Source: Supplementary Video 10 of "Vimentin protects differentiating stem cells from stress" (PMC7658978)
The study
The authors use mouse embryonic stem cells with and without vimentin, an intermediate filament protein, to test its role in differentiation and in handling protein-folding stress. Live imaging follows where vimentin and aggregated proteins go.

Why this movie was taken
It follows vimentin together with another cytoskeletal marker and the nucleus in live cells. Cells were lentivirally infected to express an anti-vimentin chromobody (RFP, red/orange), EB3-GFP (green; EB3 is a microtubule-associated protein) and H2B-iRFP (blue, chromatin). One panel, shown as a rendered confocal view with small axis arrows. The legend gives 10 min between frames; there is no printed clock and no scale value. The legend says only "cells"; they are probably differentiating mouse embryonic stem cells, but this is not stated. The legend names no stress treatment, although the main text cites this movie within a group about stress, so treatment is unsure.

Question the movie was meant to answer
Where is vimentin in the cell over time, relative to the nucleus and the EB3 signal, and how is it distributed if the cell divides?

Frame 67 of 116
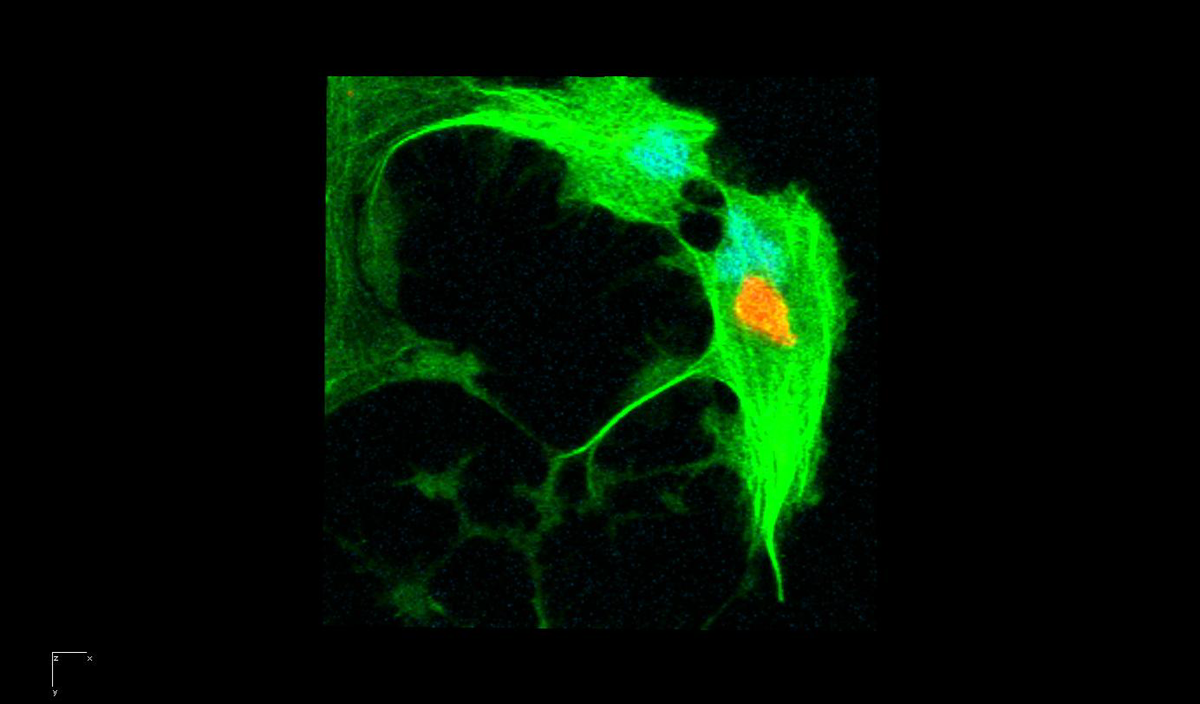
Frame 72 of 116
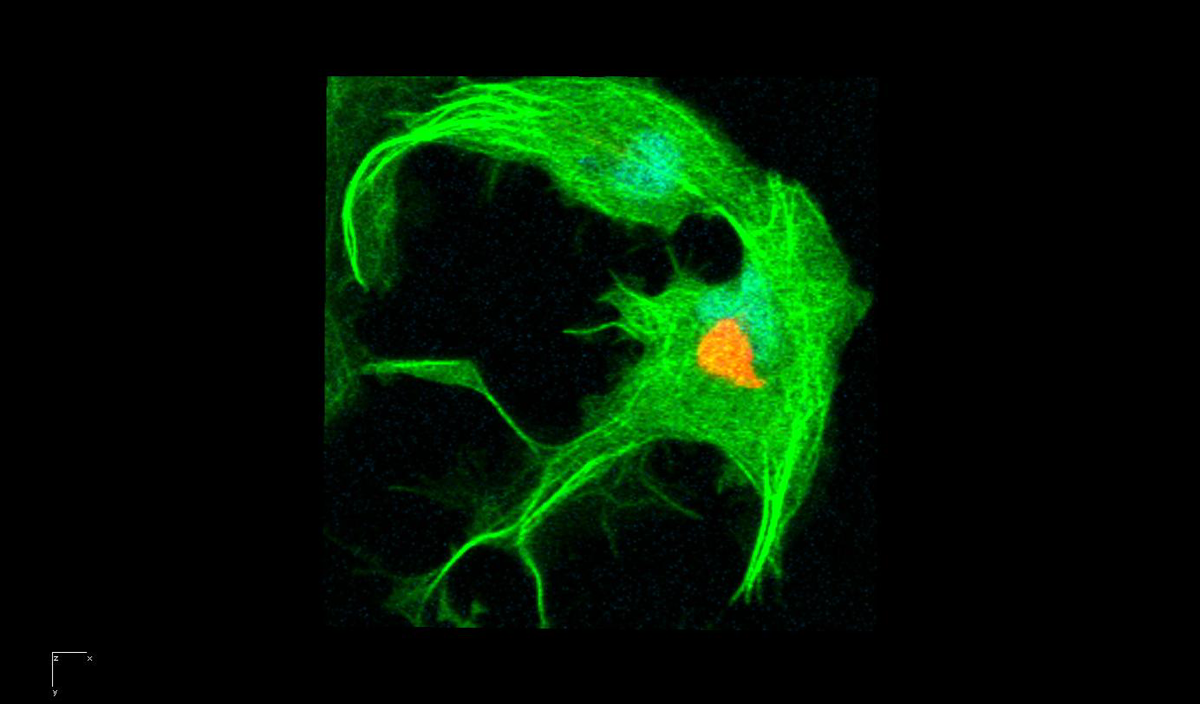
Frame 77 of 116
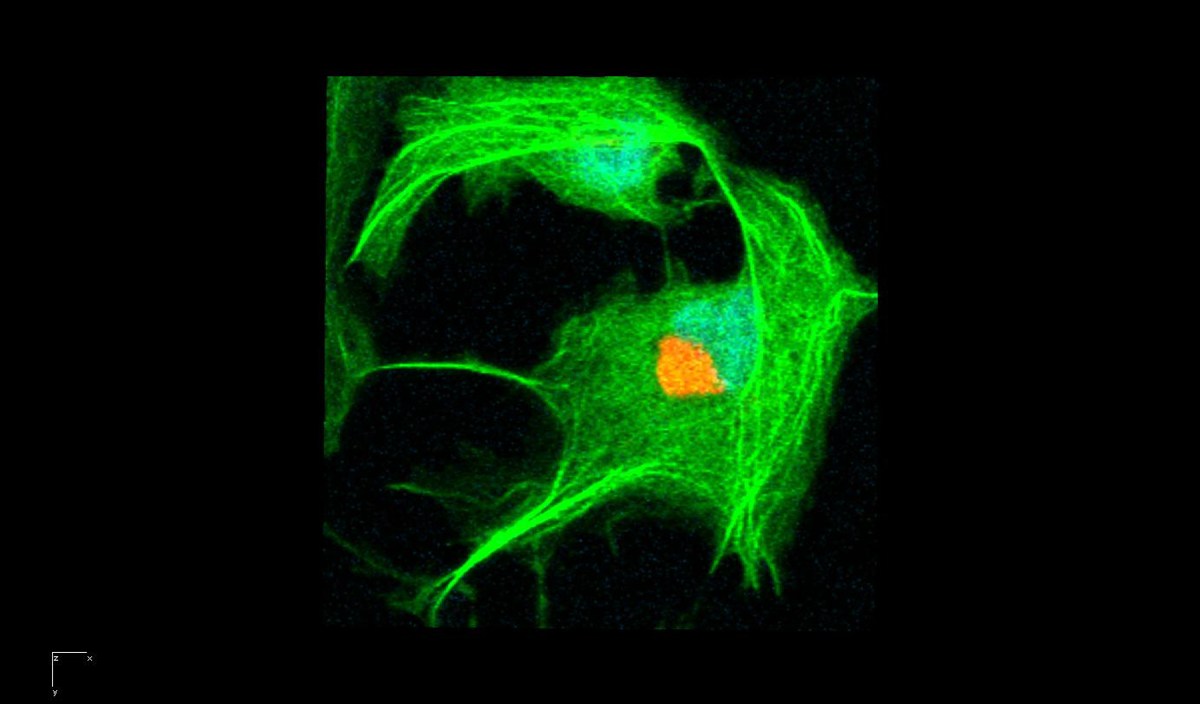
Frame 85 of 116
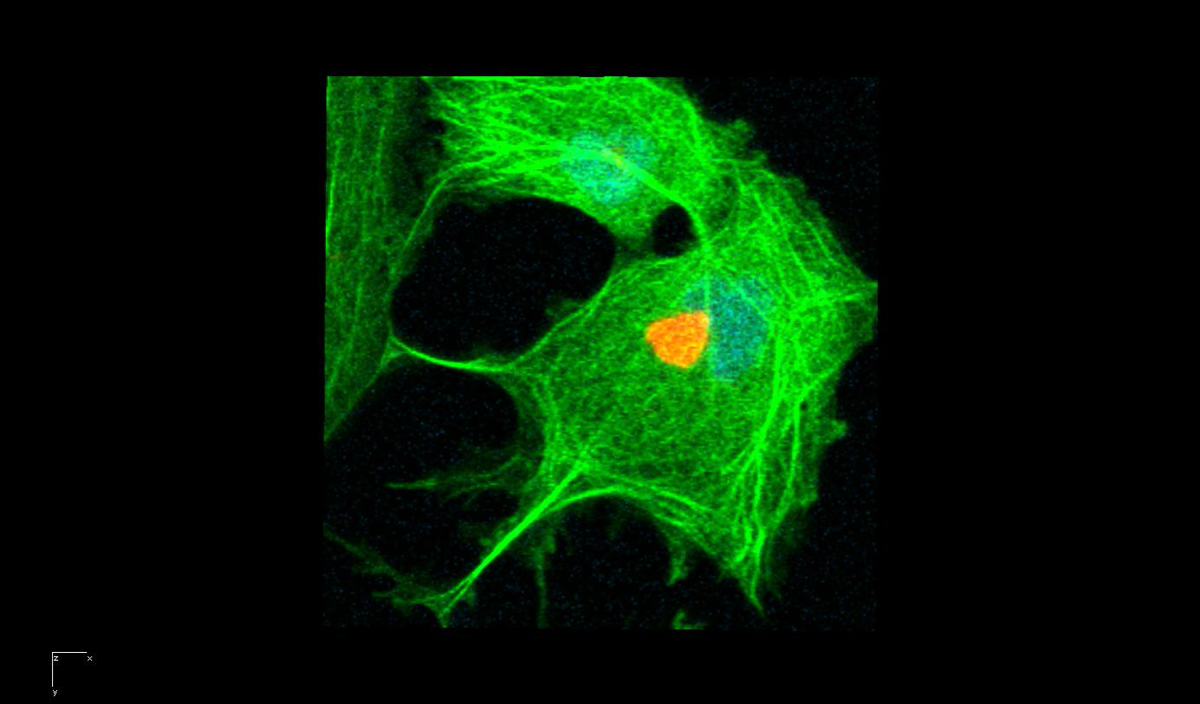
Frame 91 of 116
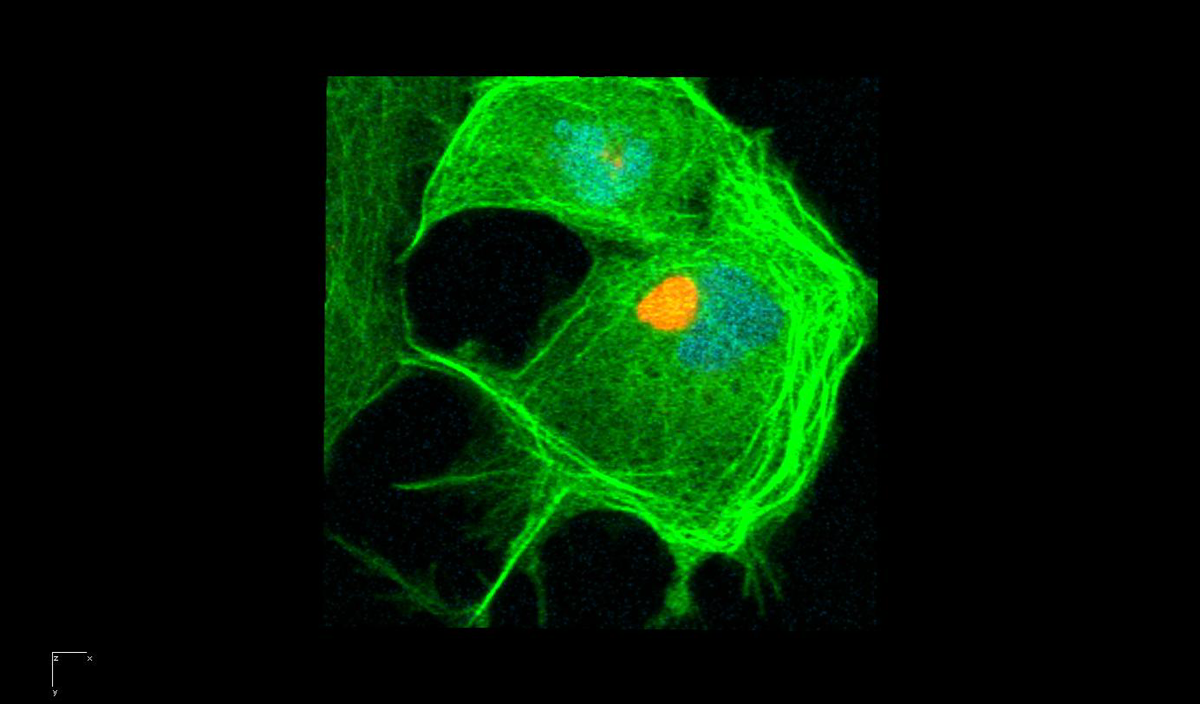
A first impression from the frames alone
Two nuclei in what looks like one cytoplasm differ in EB3-GFP: the lower clears it, the upper keeps it. Soon after division both nuclei show strong EB3-channel signal over chromatin. The lower nucleus loses it between about frames 79 and 91 and then resembles the mother nucleus. The upper nucleus still looks brighter than the surrounding cytoplasm at frame 116, about 530 min after chromatin separation, even inside a common microtubule ring. EB3-GFP should be largely excluded by an intact envelope, as in the mother. One idea is that EB3 was trapped when the envelopes re-formed and only the lower nucleus regained normal transport; the upper one, which is smaller, cleft and beaded, may have a defective envelope or pores. Stronger H2B display, a different depth, or a hidden membrane between two cells could also contribute. The notes call this unexplained.

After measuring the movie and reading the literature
Sister nuclei differ in keeping out EB3-GFP
In the one division filmed, one daughter nucleus pushed out the microtubule protein EB3 within about 4-5 hours, while its notched sister only partly cleared it and then filled up again; a leaky nuclear envelope is the likeliest cause but was not tested.

The cause is untested: no lamin, pore, import marker or raw stack is available, and the case is one division in one cell. What follows separates what is seen from what is inferred.

After mitosis a nucleus must rebuild its envelope and clear cytoplasmic proteins caught among the chromosomes. EB3-GFP reports this by chance: it is low in the mother nucleus here and low in the interphase nuclei of the paper's other EB3 movie opened.

Seen. The H2B colour itself contains green (about 0.65 units per unit blue), so I removed it under two bracketing blending models. At frames 66-78 the sisters are alike (N/C 0.83 and 0.81 additive; 1.21 and 1.13 screen). By frames 96-115 the lower is 0.50 or 0.66, approaching the mother's 0.37 or 0.52, while the upper is 1.00 or 1.40. The twofold difference is the same under both models and far exceeds what slightly brighter H2B could add. Green steps up at the upper chromatin edge and down at the lower one, and shows the chromatin's cleft.

Two parts of the first account change. Whether the upper nucleus exceeds its cytoplasm depends on the blending model. And it did not simply hold EB3: it fell until about frame 90, then refilled within about 40 min while the lower nucleus stayed low.

Inferred. Trapping alone does not explain refilling; entry through a leaking or ruptured envelope would. The context fits: chromatin was irregular and stretched at separation, and the upper nucleus is small, notched and beaded. Several measurements do not fit neatly. The nucleus enlarged during the refill, the red chromobody showed no clear entry, H2B rose 8%, overlying microtubules cleared at the same time, and under screen blending the ratio exceeds what a leak gives. I put envelope failure at about 60% and the specific late leak at about 40%.

The upper nucleus also lacked the large vimentin body, but one cell cannot support a role for vimentin.

The searched text, video legends, Figure 2, Supplementary Figure 1 and the supplementary text do not report this; Figures 1, 3 and 4 were not opened. The kind of event is known: cytoplasmic reporters enter ruptured nuclei and persist, while normal post-mitotic nuclei recover (PMC10933478), and missegregated chromatin acquires fragile envelopes (PMC7289584). New is only this example, in which one sister serves as control for the other.

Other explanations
1. Pores or export deficient, EB3 retained since mitosis (15%). For: sister contrast, small nucleus. Against: refill at 90-94 needs entry. Untested: pore staining, export.
2. EB3 binding inside the upper nucleus, e.g. to chromatin or intranuclear tubulin (10%; could accompany a leak). For: screen-model N/C 1.4. Against: diffuse signal, no filaments; model-dependent. Untested: photobleaching.
3. Optics or depth (12%). For: rendered view with unknown z handling; overlying filaments clear at about frame 91 as green rises. Against: after frame 100 both nuclei lie inside one microtubule ring; signal steps at the H2B edge; dark cleft; similar H2B sharpness. Untested: raw stack.
4. Display mixing from H2B as sole cause (about 2%). Sizeable for all nuclei, but roughly 5-20 of the ~90-unit difference.
5. Two apposed cells instead of one cytoplasm (about 1% as a cause). Cannot be settled without a membrane marker, but each cytoplasm ring was measured locally.

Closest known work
Nearest, opened: PMC10933478. A cytoplasmic reporter (118 kD) enters nuclei on rupture, persists at least 150 min and often to the end of imaging; post-mitotic nuclei normally recover their N/C ratio soon after envelope assembly. Same: normal post-mitotic recovery, persistent nuclear entry after rupture. Differs: designed reporter with NLS marker in human cancer cells. Left as new: only the example, EB3-GFP in two sister nuclei of one division with one recovering and one dipping and refilling.
PMC7289584 (opened): review; lagging chromosomes, bridges and micronuclei have fragile, pore-poor envelopes, largely irreversibly. Differs: mainly micronuclei and bridges, not one whole sister nucleus.
PMC11647624 (opened): vimentin accumulates at nuclear concavities; cites dysmorphia-linked rupture. Same: red signal in the upper nucleus's cleft. Differs: no EB3 or sister comparison.
PMC11123513 (opened): review of envelope reassembly and repair; background.
PMC13258145 (opened): mitotic defects, bridges and lobulation; no EB3.
PMC8491657 (abstract only): Drosophila sibling nuclei differ in size and envelope composition; programmed, not defective.

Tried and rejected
Pure colour mixing (too small). Pure trapping of mitotic EB3 (upper refills at 90-94). A defocus jump as sole cause (H2B sharpness and intensity change little, though not zero). Free chromobody as a second leak reporter: upper nucleoplasmic red rises 9.3 to 10.9 at frames 90-94 as its ring rises 7.0 to 8.5, so no clear entry; confounded by filaments in the cleft. Nuclear shrinkage as a rupture sign: not seen at 90-94; an area drop 6,643 to 5,602 px at frames 96-98 came after the refill and partly reversed. Fixing the blending model from pixel slopes: inconclusive. Frame 116 areas are a segmentation error of touching nuclei and were not used. Frames 63-64 are clipped in green (76-89% of nuclear pixels) and not used for ratios.

